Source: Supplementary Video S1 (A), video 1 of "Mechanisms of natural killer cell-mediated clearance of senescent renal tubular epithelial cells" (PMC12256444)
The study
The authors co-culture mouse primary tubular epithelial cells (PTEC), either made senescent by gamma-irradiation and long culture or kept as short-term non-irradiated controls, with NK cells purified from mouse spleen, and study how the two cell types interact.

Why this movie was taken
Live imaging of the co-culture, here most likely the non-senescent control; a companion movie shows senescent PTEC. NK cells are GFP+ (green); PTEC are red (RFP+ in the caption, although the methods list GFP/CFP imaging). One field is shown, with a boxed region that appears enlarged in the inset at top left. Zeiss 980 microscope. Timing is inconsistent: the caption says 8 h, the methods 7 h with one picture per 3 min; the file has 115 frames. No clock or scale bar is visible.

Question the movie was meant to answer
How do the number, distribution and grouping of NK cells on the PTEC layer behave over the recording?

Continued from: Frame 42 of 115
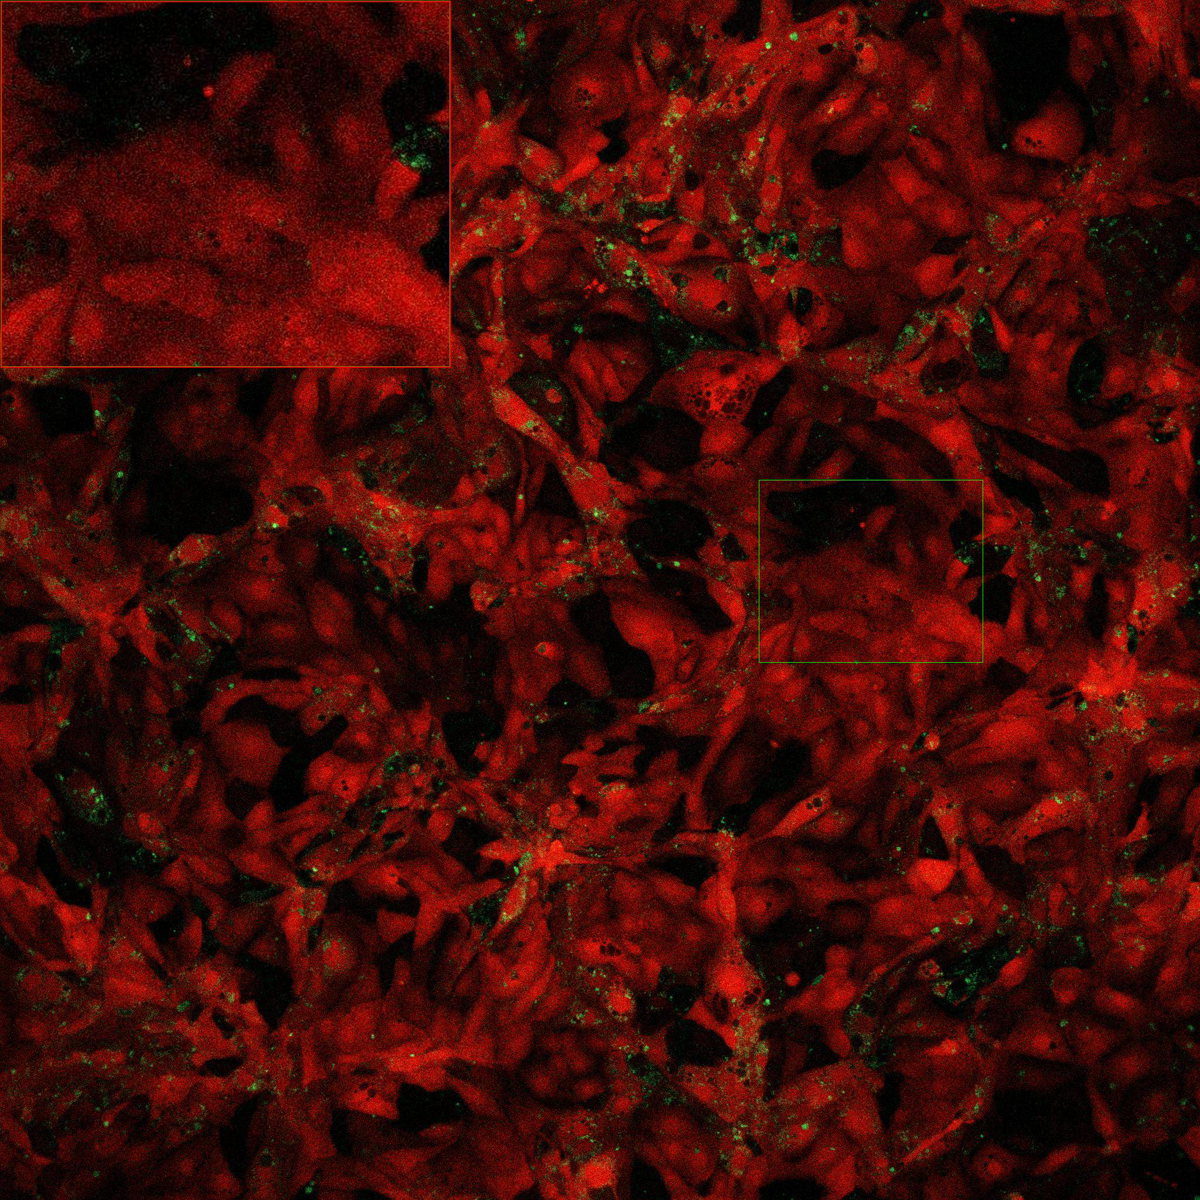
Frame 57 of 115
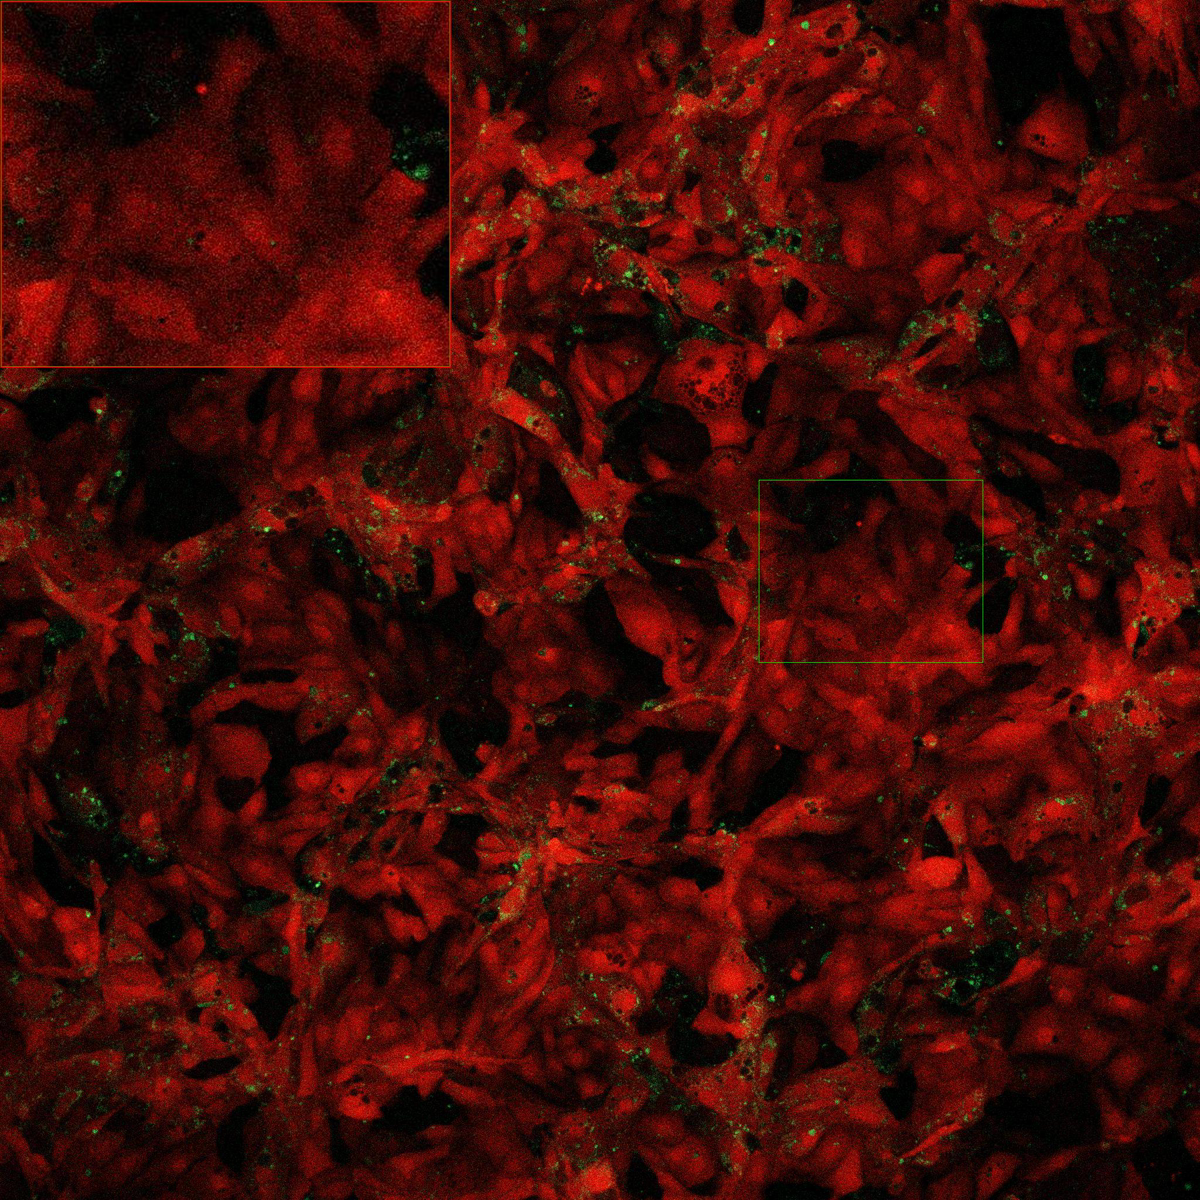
The epithelium keeps remodelling with almost no NK cells on it. Over about 45 minutes, at 3-minute spacing, few round GFP+ cells remain, no groups re-form and the boxed region is not recolonised. Whatever removed the NK cells has not reversed, and the epithelium is as sharp as when they were present, so lost focus is unlikely; detachment and death cannot be separated.

RFP+ cells gradually change shape around the boxed gap, and dim signal now fills part of it, probably thin protrusions spreading into free space. Elsewhere, some gap borders become smoother and rounder, which could reflect tension in the surrounding cells or unlabelled cells occupying those spaces. The large vacuolated cell again rearranges its vacuoles without rupturing and creeps on by about another NK-cell diameter, so its appearance does not signal imminent death.

The fine granules stay in much the same patches, including the cluster beside the box. This favours material held inside epithelial cells, some perhaps lacking RFP, over mobile NK cells. The rounded RFP+ body below the box persists, now nearly circular, and no new killing is evident.

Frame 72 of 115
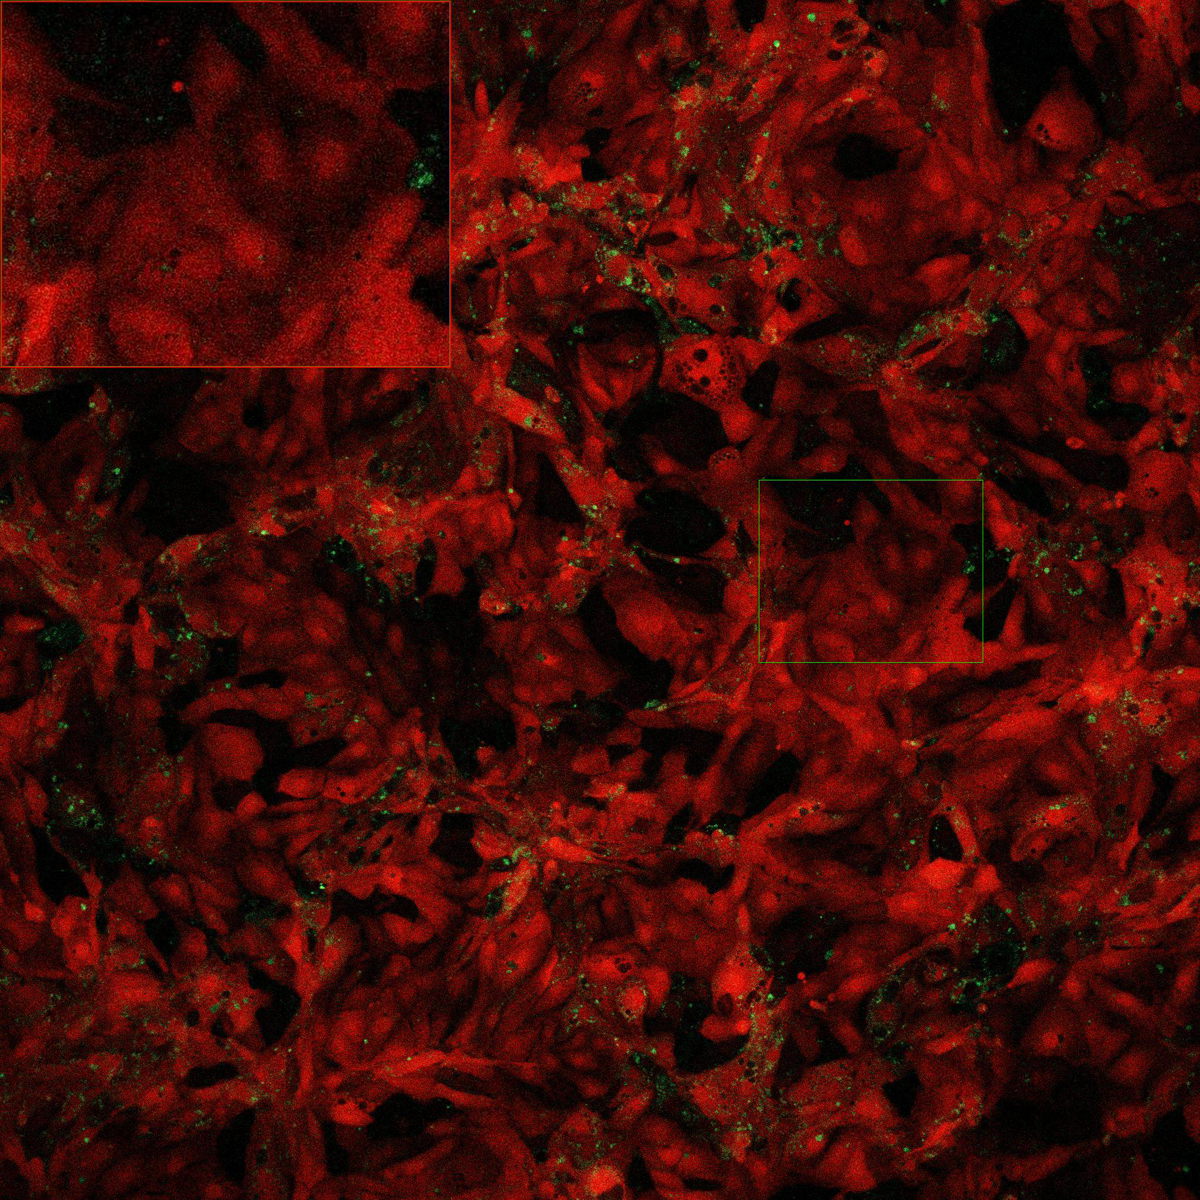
The epithelium keeps remodelling in a field where NK cells have not returned. Over about 45 minutes, at 3-minute spacing, no GFP+ groups form and the boxed area stays essentially empty of them, while the fine granules keep largely to their established patches. With so few contacts, these epithelial changes are hard to attribute to ongoing NK attack.

The large vacuolated cell moves faster than before, by about two to four NK-cell diameters, and the gap behind it widens and rounds, probably because the cell draws its trailing edge away. Inside it, two large round vacuoles become sharp from about frame 66, while many small ones remain. One was already a blurred disc at the same place, so it probably moved into the imaged slice. The other appears where smaller vacuoles were crowded, so fusion is possible. The cell remains intact; vacuoles also become clearer in a few other cells, which suggests stress but does not establish senescence.

The boxed gap has not closed, so the dim signal noted earlier did not lead to lasting coverage. The round RFP+ body below the box loses its round form from about frame 60 and becomes a small, granular remnant wedged between neighbours, perhaps a dying cell being compressed or engulfed. No wave of epithelial rounding or loss is visible.

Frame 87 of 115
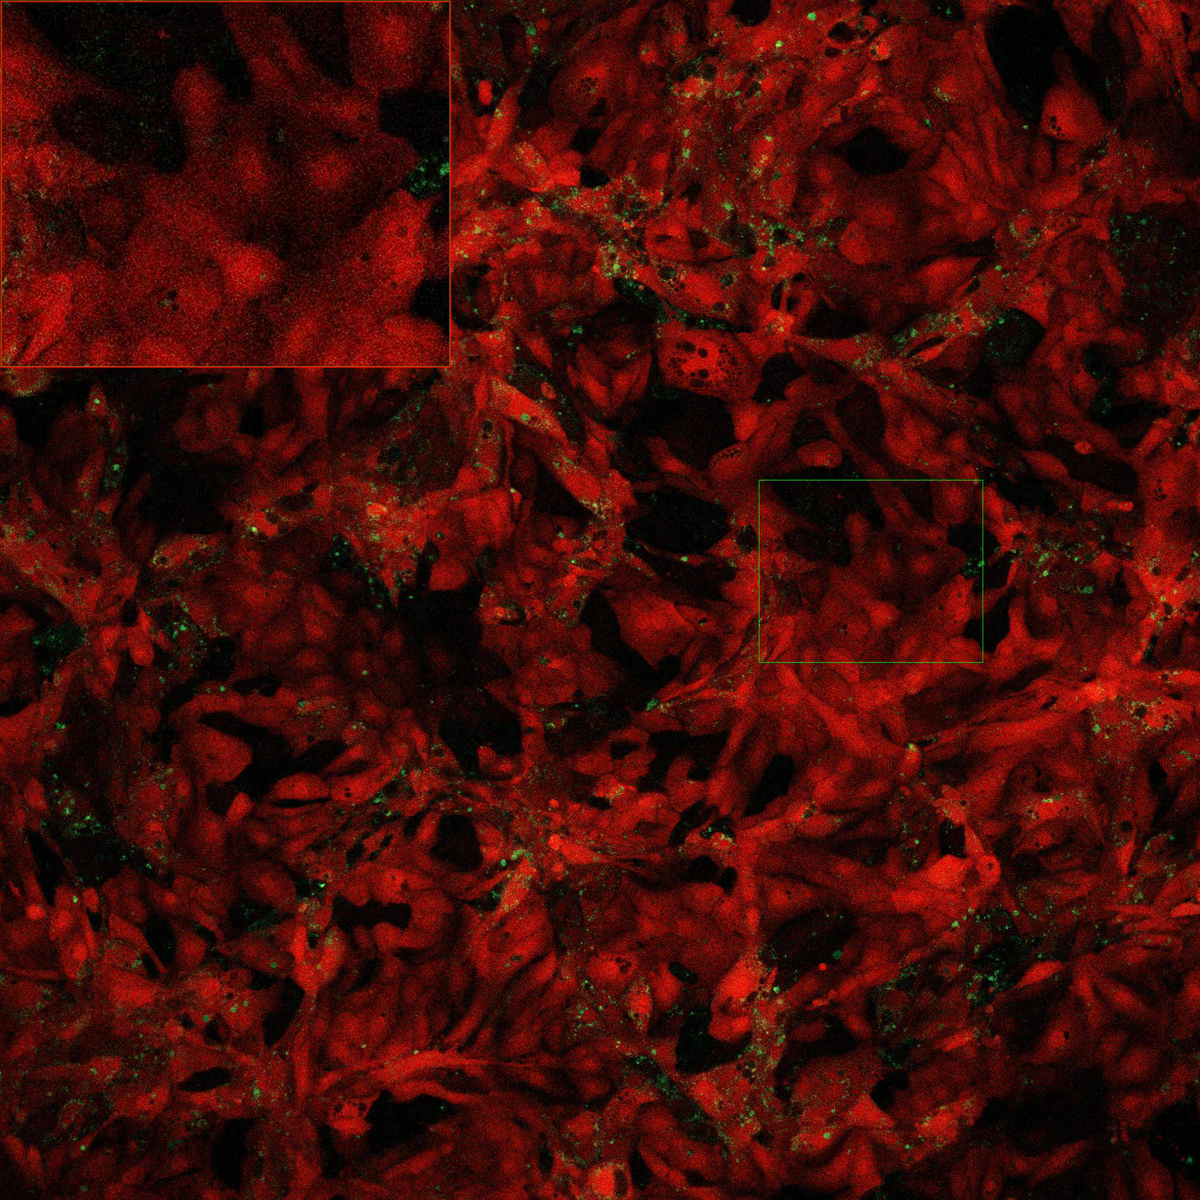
The epithelium is still rearranging its edges, and NK cells have not come back. Over about 45 minutes, at 3-minute spacing, no GFP+ groups form, and the granules remain in their established patches, including the cluster beside the box.

RFP+ cells around the boxed gap draw back unevenly, leaving a blunt projection between enlarged free spaces, and another opening widens just above the box. Actin-driven retraction and pulling by neighbouring cells probably explain this, although thin cell margins could also leave the focal plane. A small RFP+ fragment in the boxed gap is no longer distinct after about frame 80; it may have drifted away or been taken up.

The large vacuolated cell broadens. The two large vacuoles seen earlier persist, the upper one smaller, and a third, with smaller vacuoles close by, becomes distinct beside it around frame 83. Such a sudden appearance could mean fusion of smaller vacuoles or movement into the imaged slice. The cell stays intact, so the epithelium looks mobile and partly stressed, with no visible sign of NK attack.

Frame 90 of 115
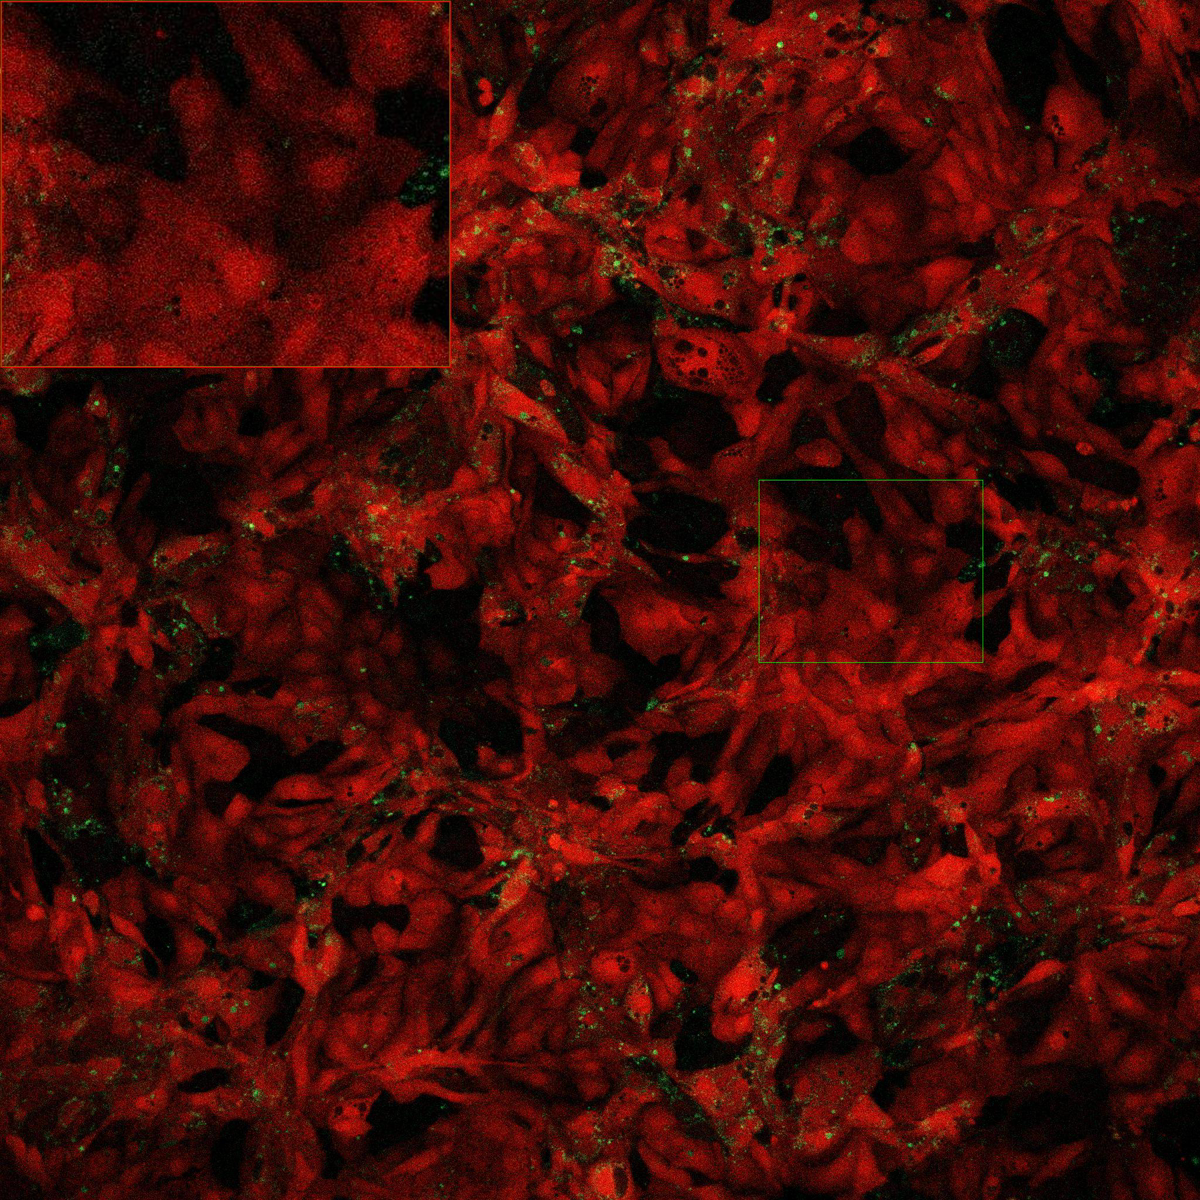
The clearest event in these 9 minutes, at 3-minute spacing, is inside the large vacuolated cell: two neighbouring vacuoles meet and become one. They touch at frame 88, share one outline at frame 89 and form a single rounder vacuole at frame 90, about two and a half NK-cell diameters across. The rest of the cell, including its other large vacuoles, stays in the same slice with the same sharpness, so true fusion is likelier than a focus shift. Endosomes and lysosomes are known to fuse like this, though these vacuoles carry no marker. The cell keeps its outline.

Elsewhere the epithelium makes small internal and edge movements, and no NK groups re-form. NK cells have had hours to return and have not, so whatever removed them looks lasting within this imaged layer.

The granules shift slightly within their patches, including the cluster beside the box, without spreading across the epithelium. Short movements within a bounded territory fit vesicles carried or jostled inside epithelial cells, probably lysosomes, better than crawling NK cells, though NK debris taken up by the epithelium could look similar. The projection into the boxed gap stays put, so the earlier retraction has slowed or paused. No epithelial cell visibly rounds up or detaches.

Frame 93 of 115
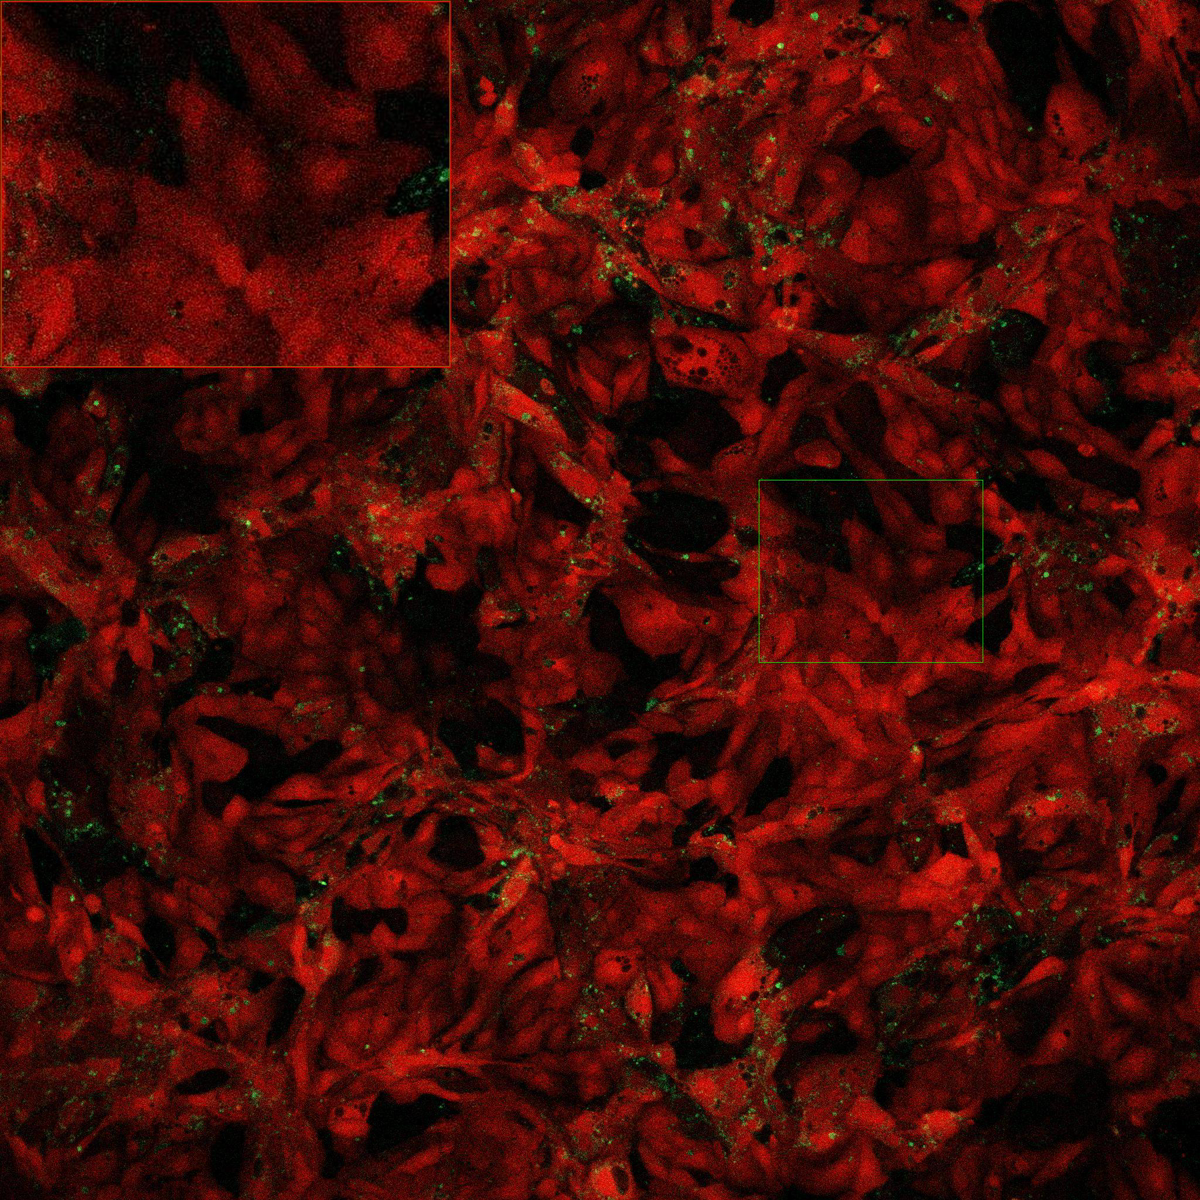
The fused vacuole in the large vacuolated cell keeps growing over about 9 minutes, at 3-minute spacing, reaching roughly three NK-cell diameters, although its edge is blurred. The smaller vacuoles around it largely hold their places, which supports swelling of this one compartment, by further fusion or fluid uptake, over a general change of slice. No NK groups re-form.

Within the box, a rounded RFP+ mound lengthens image by image into a bright diagonal band, which begins to neck against its neighbour. This is stepwise and local, and overall sharpness does not change, so the cells are probably elongating and pulling apart. A brief dimming at frames 91 and 92 affects GFP and RFP across the whole field and has fully reversed, so it has no biological meaning. The projection into the boxed gap now ends in a slender tip.

The granules beside the box remain confined to a compact oval patch between RFP+ cells. This supports vesicles or taken-up material inside a cell lacking RFP, though trapped NK debris is not excluded. No epithelial death is evident.

